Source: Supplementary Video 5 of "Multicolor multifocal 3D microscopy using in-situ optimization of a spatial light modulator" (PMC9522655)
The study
The authors build a microscope that records nine focal planes in one camera image, and switch a programmable grating between colours to film several fluorophores in 3D.

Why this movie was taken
It is one colour channel of a test on live E. coli MG1655 carrying a GFP plasmid, mixed with HEP G2 human liver cancer cells stained with SYTO 62 (red nucleic acid dye, imaged in a separate 671 nm channel). Greyscale here is the 512 nm channel, excited at 488 nm, for GFP in the bacteria. The 3 by 3 tiles show the same field at the same moment at nine depths, set 500 nm apart; the centre tile is z = 0. Each tile is roughly 27 µm wide. Exposure 100 ms per colour; frame interval not stated. No clock or scale bar.

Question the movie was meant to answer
Where are the bacteria in the volume around the liver cells, and how do their positions change over time?

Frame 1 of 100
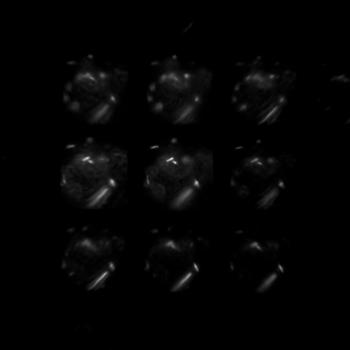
Live E. coli lie around and between what are probably two rounded HEP G2 cells, and GFP made from a plasmid fills each bacterium's cytoplasm so that its whole body glows. The nucleic acid stain is recorded in a companion channel of the same frames, which shows two smooth oval bodies, probably mostly nuclei: one complete, about 10 µm across, and one cut by the field edge. Here the complete one ("the liver cell" below) appears only as a faint round haze, probably autofluorescence plus out-of-focus bacterial light. In other work E. coli swims at about 16 µm per second (PMC5435708); cells that lose motility or adhere only jiggle or pivot. The nine planes span about 4 µm of depth, so the movie can test which bacteria are held near the host cells and which move in 3D.

At the start, bacteria ring the liver cell's edge at several depths. Two short rods near its upper margin and one on its left flank are sharp around z = 0, while a rod against the neighbouring host cell is crisp only in other planes. Below the gap between the two host cells lies a bacterium roughly 10 µm long, probably a filament that grew without dividing, or cells still joined end to end; swimming is too slow to draw such a streak in 100 ms. The crisp short rods moved little during the exposure, but one frame cannot show attachment, and nothing here demonstrates invasion. Brightness differences may reflect plasmid expression as well as focus.

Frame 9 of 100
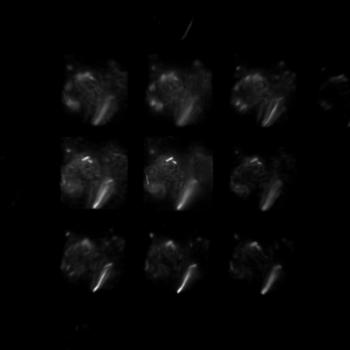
The bacteria now separate into held and mobile cells. The rod pair near the liver cell's upper margin and the rod on its left flank keep their position and angle throughout, while neighbours shift between frames. That strengthens the case that these three are adhered to the host cell or the glass beneath it, though the frames cannot say which. Rods just outside the upper left margin come and go and change depth and orientation, as free swimming or drifting cells would.

The long bacterium swings gradually to an angle about 15° steeper, its far end moving about 2 µm while its near end shifts less, so it is probably loosely tethered there and pushed by flow or its own flagella. The short rod at that near end turns into line with the filament, then stops being distinct. A hook now occupies its place, either the filament's own bent tip or the rod lying against it, so the apparent lengthening is not evidence of growth. The filament's brighter far end probably reflects tilt and focus, not new GFP.

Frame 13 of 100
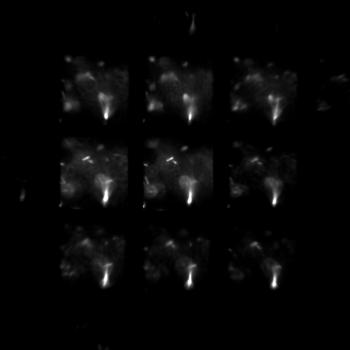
The long bacterium keeps pivoting about its near end, whose hook stays in place while the far end sweeps roughly 5 µm through successive frames. This supports the idea of a flexible tether or a lodged end. Its projected length falls as its far end brightens, and that end stays bright across many planes. The filament is therefore probably tilting along the optical axis, stacking more GFP behind each point, rather than shrinking or making GFP. Flow, flagella or collisions could drive the swing.

A bright patch crosses the filament's middle, then fades. Later another patch sharpens beside the near end, in different planes from those that best resolve the hook. It is probably a separate bacterium passing or nudging the filament, though the frames cannot say whether both patches are one cell.

The upper-margin pair does not move, consistent with firm adhesion. The left-flank rod stays put but now leans slightly, so its hold may allow pivoting. New bacteria appear along the outer left side and above the liver cell, changing position and focus between frames as mobile cells would.

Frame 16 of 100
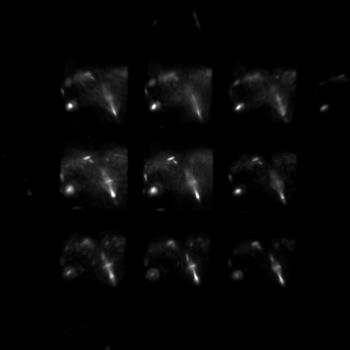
The long bacterium keeps pivoting about its near end, and a separate bacterium now lines up with it. The near end, at the small crossbar, stays within about half a micrometre while the far end swings about 4 µm further. The compact bacterium that had sharpened beside the hook climbs away from it and by frame 16 lies out as a short rod beyond the crossbar, so the two cells together draw a straight body roughly 12 µm long in projection. A single filament rocking about a point inside its body would look similar, but the small cell can be followed on its own from frame to frame. The hook is probably a short rod lying across the filament's near end and staying put, beside the neighbouring host cell. As the pivoting arm turns, its far end dims, supporting tilt rather than growth or GFP synthesis.

At the liver cell's lower left, a blurred bacterium becomes compact and bright with little lateral movement, probably through a change in depth or by tipping more upright. The upper-margin pair holds fast. The left-flank rod keeps its place but looks shorter, consistent with pivoting. The cells above it left view by the next frame, as mobile bacteria would.

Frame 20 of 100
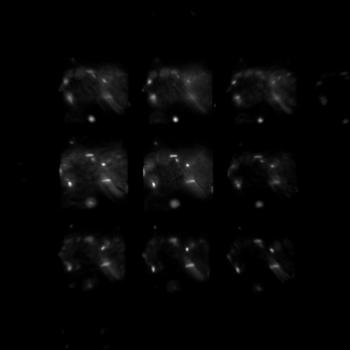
The two host cells shift in opposite directions and carry some bacteria with them. In the companion stain channel the liver cell's stained body moves about 1.5 µm toward its upper margin, mostly by frame 20, while the neighbouring body moves about 1 µm the other way, so this is host cell movement, perhaps rolling, rather than stage drift. The lower-left bacterium, which changes from a spot to a rod and focuses in different planes, moves about 2 µm the same way along the liver cell's edge. The upper-margin pair shifts roughly a micrometre, and its brighter rod turns about 20°, so these cells are probably riding the host while pivoting on flexible attachments.

Between the host cells, the lined-up bacteria come apart. The upper, short cell kinks away, contracts to a compact spot and ends about 6 µm from the crossbar, with a dark gap between them in every plane. The filament swings about 3 µm, mostly early on, then fades and broadens while the crossbar sharpens in place. It has probably moved to another depth, where thinner traces persist, with no need for GFP loss. The crossbar's independence supports a separate, anchored rod. Another bacterium crosses the focus above the filament within about three frames, as a mobile cell would.

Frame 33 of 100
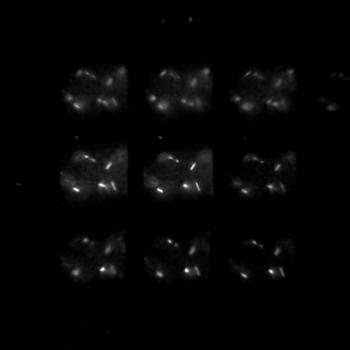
The bacteria on the filament's side of the liver cell lose the arrangement they had held, and the change is abrupt. The filament's trace fades first, so it has probably left these depths; nothing shows it dividing. The crossbar rod persists until about frame 29, then its site holds a compact cell and soon two rods at new angles. One may be the crossbar turned through a large angle, but I cannot say which, so its anchorage was temporary. The compact bacterium above it becomes a rod about 3 µm long within two frames, probably by tipping flat into focus. The upper-margin pair realigns around the same time and sharpens in other planes. A shared push from flow or a collision is possible, although the lower-left rod barely moves then.

That rod had earlier slid about 3 µm back down the cell's edge, turning to follow its contour, as if loosely adhered. Another bacterium briefly lay within the cell's outline in a few planes, then disappeared, more consistent with passing over or under than invasion.

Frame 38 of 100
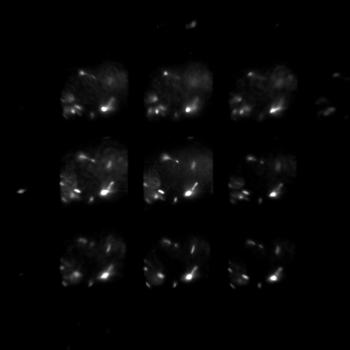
The two bacteria at the crossbar's old site close up against each other, probably because one is held at one end and the other is free to slide. The rod swings about 55°, mostly within two frames. Its upper end barely moves while the lower end sweeps toward the compact cell, and it then holds its new angle. The compact cell shifts about 3 µm to meet it and brightens. The GFP signal at this site, summed over all planes, rises about 1.7-fold, more than overlap of the two would give, so part of a longer body standing upright may be entering these depths. Contact could be chance or sticky surfaces; the frames do not show a bond.

The rod above turns back and forth as a blurred bacterium passes or nudges it, then sharpens in other planes, so it has changed depth. Meanwhile the lower-left rod and the smaller spot of the upper-margin pair stay put; the pair's other member shifts and tilts. That weakens a shared flow and favours local pushes or self-propulsion, with differing attachments.

Several more bacteria appear around the lower-left rod at different depths, so mobile cells are gathering there, at least briefly.

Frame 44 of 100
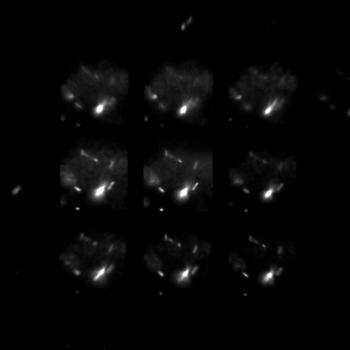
The two bacteria that had closed up now separate, so their contact was probably loose. The thin rod keeps its upper end in place, as an end-anchored cell would. Its bright neighbour draws back about 2 µm and changes from a compact spot to a body roughly 6 µm long, probably tipping over from a more upright position. Its signal summed over the planes is by now several times that of a short rod, as a long cell seen steeply would give; overlapping cells are possible. This lengthening is too abrupt for growth. A small bacterium comes in alongside and reaches the rod's upper end within a frame, then becomes indistinct. It may have nudged the pair, but the tipping had already begun.

The upper-margin pair's larger member swings and dims in several planes while the smaller spot shifts little, so that end probably carries the firmer attachment. The lower-left rod keeps its place until the last frame, when the liver cell's stained body steps about 1.3 µm toward the upper margin in the companion channel and bacteria at its edge begin to follow by about half a micrometre. Most bacteria that had gathered around that rod have gone or blurred, making the gathering a transient encounter rather than recruitment to the liver cell.

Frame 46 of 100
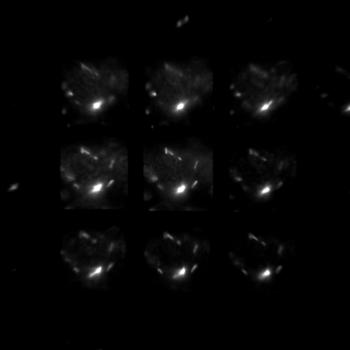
The liver cell itself is moving, and the bacteria around it shift with it. The bright body, the thin rod beside it, the lower-left rod and the upper-margin pair each move roughly 0.6–1.6 µm toward the upper margin, mostly within one frame, then nearly stop. In the companion channel the liver cell's stained body goes the same way, completing about 1.8 µm of travel that began a frame or two earlier, while the neighbouring host body moves only about 0.6 µm. The two host bodies' unequal steps, and the rod above the thin rod hardly moving, argue against simple stage drift. Bacteria adhered to a rolling or sliding liver cell fit best; what pushes the cell, perhaps a pulse of flow, is not shown.

The bright body also turns to a shallower angle, opening a gap from the thin rod, so their contact has ended. The lower-left rod dims around z = 0 but stays visible in other planes, probably tilting or changing depth. On the left flank, the haze thins and separate compact bacteria emerge, while the sharp cell below the liver cell vanishes into blur within a frame, consistent with mobile cells changing depth.

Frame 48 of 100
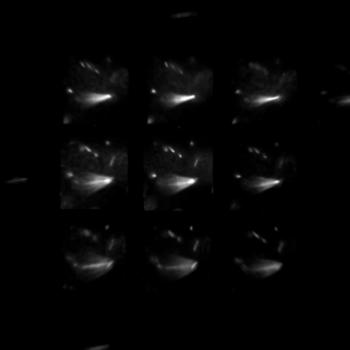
The bright body is probably a long filament that has suddenly tipped over. It first leans and lengthens slightly, then within a single frame opens into a fan with a bright, narrow apex and a diffuse far side about 13–15 µm away at z = 0. In planes to one side of z = 0 the same body is a narrow streak only about 8–9 µm long, so the fan is mostly a tilted filament running out of focus, not a fast sweep during the exposure. No growth is this fast. Its length and its GFP signal, several times a short rod's, match the earlier filament, which had left these depths; it could have returned standing upright.

The apex has moved about 4 µm onto the thin rod, so the gap was temporary.

Both host cells' stained bodies move about a micrometre toward the upper margin meanwhile, and the smaller upper-margin spot follows by the same amount, as if carried. The rod above the filament holds its place, which argues against drift of the whole field. The upper-margin rod separates into a row with a third, fainter body, while new compact bacteria appear above and below the liver cell, as mobile cells would.

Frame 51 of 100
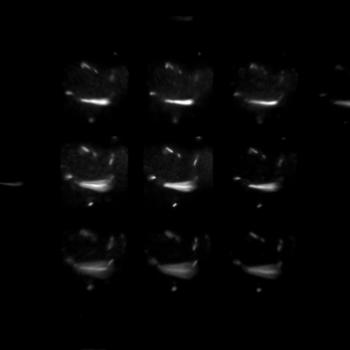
The long bacterium has probably settled nearly flat after tipping over, with its body off the depth of z = 0. By the next frame its fan becomes a parallel band, which measures about 10 µm long in the planes that resolve it. The band then stays almost still, narrow and bright toward one end of the plane series and steadily broader and dimmer toward the other, as a defocused, slightly tilted rod would look. The blur now widens at the opposite end, so the filament has probably tilted slightly the other way. Its former apex has slid about 2–3 µm away from the upper margin, so that end was not rigidly fixed. The thin rod stays in place beside it, supporting a separate, more firmly held cell.

The rod above barely moves, and the lower-left rod shifts only slightly while lengthening in projection. The upper-margin trio merges back into two bodies. A compact bacterium enters focus below the filament and approaches by about 2 µm, as a mobile cell would.

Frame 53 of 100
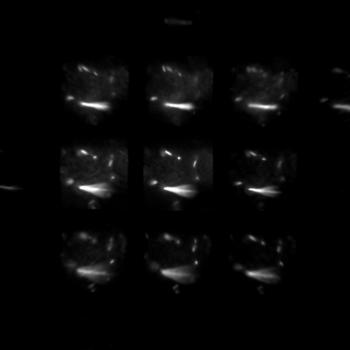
The liver cell moves back, and the bacteria around it go with it. In the companion channel its stained body travels about 1.4 µm away from the upper margin, while the neighbouring host body stays still, so this is movement of one cell and not stage drift. The bacteria at its edge follow unevenly, mostly in the last frame: the lower-left rod moves about 1.5–2 µm and the upper-margin group about 1 µm. The rod above the filament, which lies beside the motionless neighbour, slides only slightly. Bacteria adhered to a rolling or sliding liver cell would behave this way; what moves the cell is not shown.

The filament travels too, by about 1.3 µm at its near end, and tilts further. It straightens and stays narrow in some planes while its far side fans out around z = 0, so that end probably lies deeper out of focus. The thin rod hardly shifts but shrinks to a compact spot clear of the filament, probably pivoting upright on its anchored end.

A third upper-margin body becomes distinct again in other planes, so it had probably only overlapped its neighbour. The compact bacterium below the filament sharpens briefly in other planes, then blurs into a paired shape, consistent with a mobile cell changing depth; division cannot be inferred.

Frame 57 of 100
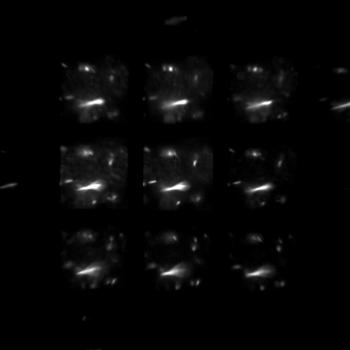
The filament pivots and tips further into depth, so it is still loosely held, probably near the end closest to the lower-left rod. From about frame 54 its far end swings some 2 µm toward the upper margin, while the near end slides about a micrometre or less. The two ends now sharpen in different planes and the projection shortens by about 1 µm, which fits tilt rather than shrinkage.

The thin rod, last seen as a compact spot, disappears from all planes within one frame, so it has probably detached or left this volume; I overestimated its anchorage.

The lower-left rod keeps roughly its place but turns from a blurred spot into a slim rod near z = 0, probably tipping flat. The upper-margin group rearranges after frame 55: its bodies crowd together and sharpen in other planes, and even the supposedly firmer small spot closes in. The rod above the filament barely moves, favouring local motion over a shared push. New bacteria appear at the outer upper left and, abruptly in the last frame, below the filament's far end.

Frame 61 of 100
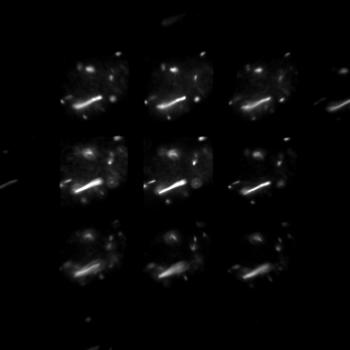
The filament rotates about a point near its middle, so my idea that it was held near the end beside the lower-left rod now looks wrong. From frame 57 to 60 its ends move about 2 µm in opposite directions and its angle steepens by roughly 25°; by the next frame it has turned partway back. Such back-and-forth turning fits a loose mid-body contact, or a free cell pushed by flow, flagella or collisions.

In frame 60 a short bacterium lies beside the lower-left end. One frame later it is no longer separate, and that end looks bright and curved in planes away from z = 0, while the filament stays straight at z = 0. The short cell has probably moved over it, making bending or growth unnecessary.

The rod above and the lower-left rod keep their places, although a compact cell now sits against the latter's outer end. The upper-margin group separates into a bright body and a faint spot. Another cell sharpens beside the filament's far end, about 2 µm or more from z = 0.

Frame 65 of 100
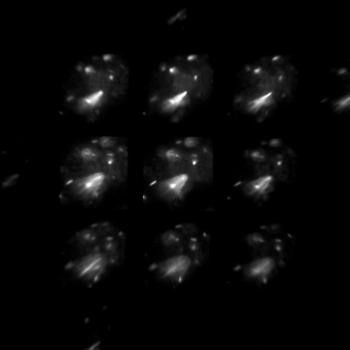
The filament first shifts bodily in depth, then tips abruptly while one end stays put. Over frames 61–64 its place and angle change little, but the planes that resolve it move from around z = 0 to the planes where the compact cell beside its far end had been sharp. That cell passes through focus in the opposite sense before vanishing, so each moved on its own and a focus or stage shift is unlikely.

In frame 65 the filament steepens by about 15°. Its far end stays narrow within roughly 1–1.5 µm of where it was, while the rest shortens and spreads into haze, probably because the other end has swung out of depth. That suggests a temporary hold at the far end, not mid-body. A short rod beneath it one frame earlier may have nudged it. The central bright spot could be stacked GFP or an overlapping cell.

The rod above, lower-left rod and upper-margin body keep their places, so this disturbance is local.

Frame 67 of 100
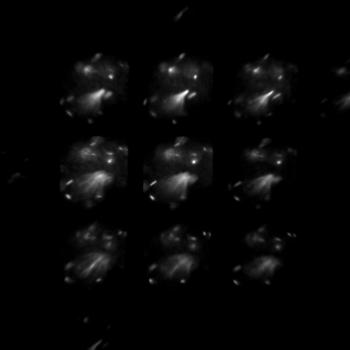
The filament's far end now acts as a real, if temporary, holding point. It stays within about a micrometre while the rest of the body fades and spreads into a wider fan at z = 0. The body narrows steadily toward one end of the plane series, so its free part has probably tilted further in that direction; a thin streak in the opposite extreme plane sits on blur and is probably an out-of-focus or overlapping image, not a second depth of the body. The central bright spot is gone within one frame while the held end stays narrow, which favours a passing cell over stacked GFP, though a change in tilt could do the same.

A short bacterium appears against that held end as a compact spot, then lies out as a rod nearly parallel to the filament, about 2 µm further on. It probably tipped flat while sliding past, and shows no sign of sticking.

At the outer lower left, another cell moves in over 1 µm per frame and turns from spot to rod. The topmost bacterium tumbles from flat to upright to slanted, travelling about 3–4 µm, mostly in the last frame. The lower-left rod between these movers stays put, so a common push is unlikely.

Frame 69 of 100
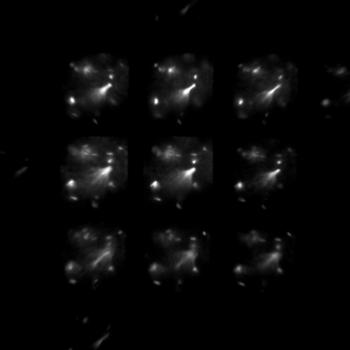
The filament lets go of its temporary hold and slides lengthwise, mostly along its own axis. Its narrow end advances about 3–4 µm in two similar steps, ending almost against the small bright bacterium above it, while the narrow image of its body in planes away from z = 0 shifts the same way. The whole body has therefore translated, rather than extending by growth. The narrow end becomes clearer at z = 0 as the fan contracts, so its tilt or depth has changed too. Flagella, flow or a push could drive this.

The short neighbour swings roughly crosswise within a frame, meeting the filament's end, then moves away and sharpens in other planes. It may have nudged the filament, but contact was brief.

At the outer lower left, the arriving cell lines up with the lower-left rod; one frame later both are replaced by a compact, bright body. They have probably overlapped or tipped upright, so that rod's steadiness has ended. The topmost bacterium leaves, while the bright cell above the filament holds its place, favouring local motion over a shared push.

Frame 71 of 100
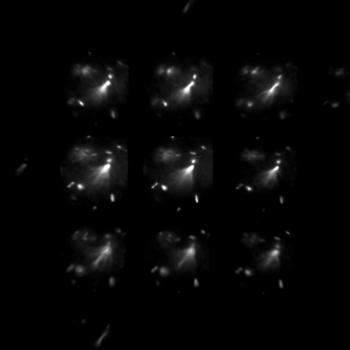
The compact bright body at the lower left was two overlapping bacteria, which now come apart. They open into a chevron of two rods within one frame, then sit about 3 µm apart. The thin one stays near the old site and is sharp around z = 0, while the brighter one shifts inward and focuses better in other planes. Because two cells were seen lining up beforehand, this is separation after contact rather than division, and their contact was loose.

The filament's lengthwise slide has nearly stopped. Its narrow end shifts by about a micrometre, still next to the small bright bacterium, while its body turns roughly 10° steeper. It may be lodged there again, though the neighbour hardly moves.

A bacterium below the filament, probably the short neighbour, travels about 6 µm away from it, turning from a spot to an oblique and then a steep rod as it comes into focus near z = 0. Active swimming or tumbling would fit. The upper-margin group blurs and loses its outer spot, so the movement remains cell by cell.

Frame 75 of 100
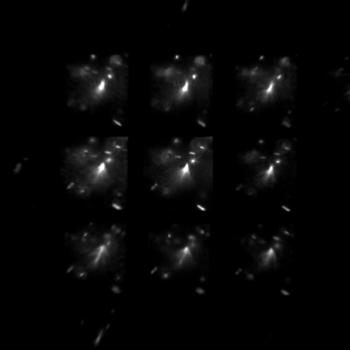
The filament lets go at its narrow end and pivots about its other, out-of-focus end. Mostly between frames 72 and 73, the narrow end swings about 2 µm away from the small bright bacterium it had abutted. The body's narrow image in planes away from z = 0 steepens by roughly 10–15° while its outer end barely shifts. It was therefore not lodged against that neighbour, as I had suggested, and the temporary hold has probably passed to the opposite end. The neighbour and the rods above stay put, so the swing is local.

At the lower left, the brighter cell of the separated pair turns and then blurs around z = 0, probably moving in depth; the thin rod only dims in place. The bacterium below the filament keeps retreating, by 3–4 µm, and rotates more than 50° while staying sharp near z = 0, as a swimming or tumbling cell might. A fainter cell follows behind, with no sign of division. A large diffuse disc beyond the rods above is probably a bacterium far outside these depths.

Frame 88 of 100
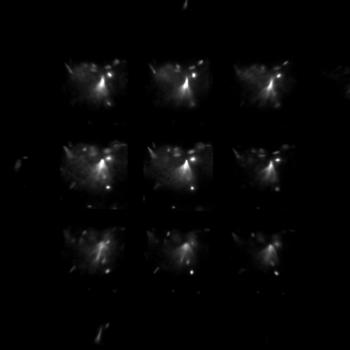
The filament has settled and creeps rather than swings, and its creep matches a slow movement of the neighbouring host cell. Its fan keeps nearly the same angle while its narrow end shifts gradually by about 1.5 µm toward the upper margin. In the companion channel that host's stained body moves about 1.5 µm the same way, whereas the liver cell's body moves about half a micrometre. The small bright bacterium and the rod above, which lie beside that host, each shift about 0.8 µm in the same direction. These cells are probably carried by it, though the filament's own sliding could add; nothing shows a bond between the filament and its small neighbour.

The rod above also turns roughly 30°, probably pivoting on a flexible attachment. Beyond it, the outer rod shortens to a spot, then sharpens in planes about 1.5 µm away, having tipped and changed depth. The thin lower-left rod refocuses in other planes but shifts by less than about a micrometre.

Mobile cells turn over around these persistent ones. The brighter lower-left cell expands into a diffuse disc and leaves these depths, and the retreating bacterium exits. Others appear briefly beside the filament and at the lower left. By the end a slanted rod lies at the upper left and a compact cell below the filament, suggesting continued exchange with the surrounding medium, not steady accumulation on the liver cell.

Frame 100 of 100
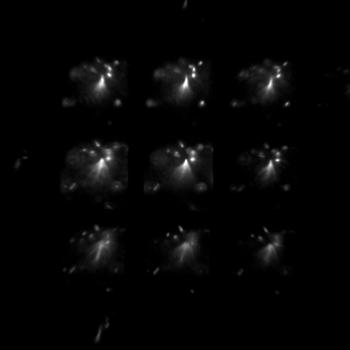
The filament has stopped creeping, as has the neighbouring host cell, whose stained body moves only about 0.3 µm. The filament's narrow end stays within a few tenths of a micrometre, beside a small bright bacterium that also holds its place, so both are probably lodged or adhered, though not necessarily to each other. The rod above them turns between frames 96 and 98, becoming a compact spot and then a steeper pair. It has probably pivoted upright, with the second body a newcomer, since division is not seen.

The upper-left rod rotates by roughly 80° while staying in the same area, slowly at first and faster by frame 96. In the next frame it lies about 4 µm further along the liver cell's upper edge, sharp in planes on the other side of z = 0, and then it is gone. A weak hold that finally failed would fit. A diffuse disc left in that area is probably another cell at a different depth. The lower-left rod remains, sharpening again near z = 0.

Below the filament, compact cells change place and depth every few frames, and one ends as a defocused disc at z = 0 but sharp in other planes. Mobile cells thus keep exchanging around a few held ones, with neither clear net accumulation nor evidence of invasion.

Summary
GFP made from a plasmid fills live E. coli around and between what are probably two rounded HEP G2 cells, seen here only as haze but as two stained bodies, one complete and about 10 µm across, in the companion nucleic acid channel. The bacteria sort into loosely held cells, which pivot, slide and let go, and mobile cells, which pass through the roughly 4 µm of depth within a few frames. Swimming, flow, collisions and movement of the host cells could all drive this.

At frame 1, short rods ring the liver cell, and a bacterium about 10 µm long, probably a filament, lies below the gap between the host cells. It pivots about one end through frames 9–16 and fades by about frame 33, as the neighbouring rods rearrange. A long body of similar length and signal, probably the same one, tips over at frames 46–48 and lies nearly flat by frame 51. It then tilts and rotates, is held at one end by frames 65–67, slides 3–4 µm at frames 67–69, creeps with the neighbouring host cell until about frame 88 and stays put by frame 100. These changes fit tilt and movement; growth, division and GFP synthesis are not demonstrated. Frame interval is unknown, so no speeds follow.

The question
Partly answered. At z = 0 the companion channel places most bacteria outside the stained bodies, at their edges and in the gap between them; a few cross the outline in other planes, as above or below. In frame 1 different rods sharpen in different planes, so their depths differ. Positions change by pivoting (9–16), local rearrangement (33), riding the host cells (16–20, 44–48, 51–53, 75–88), lengthwise sliding (67–69) and exchange of mobile cells (75–100). No persistent accumulation is clear. The stain probably marks mainly nuclei, so the host cell's surface is not drawn and on, under or inside cannot be told apart; nor can swimming be separated from flow without timing. Blurred crossings also leave some cell identities uncertain.

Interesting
1. A bacterium of about 10 µm persists among short rods. It could be a filament with blocked division, perhaps from DNA damage, light or plasmid stress, or a chain. Elongation is fairly certain, its cause unknown. In other work, E. coli of this length can still swim (PMC5435708), so self-propulsion is possible. Membrane and DNA stains would reveal septa; an SOS reporter and different light doses would test stress.

2. Held cells pivot, then release, and the filament's holding point changes (frames 65–75). This suggests weak, reversible attachment. In other work, type 1 fimbriae bind mannose on host cells (PMC10058141); their role here is a guess. Moderately sure of the behaviour. Mannose, fimH mutants and non-motile mutants, on glass with and without liver cells, would separate the causes.

3. Bacteria at the liver cell's edge step together toward the upper margin (44–48), then back (51–53), and its stained body makes nearly the same steps. From 51 to 53 it moves about 1.4 µm while the neighbouring host body stays still, which rules out simple stage drift. Fairly confident that these bacteria ride the host cell, which would support attachment to it rather than to the glass. What moves the cell, whether flow, rolling or its own contraction, is unknown. A membrane stain, a known frame interval and free beads in the medium would decide.

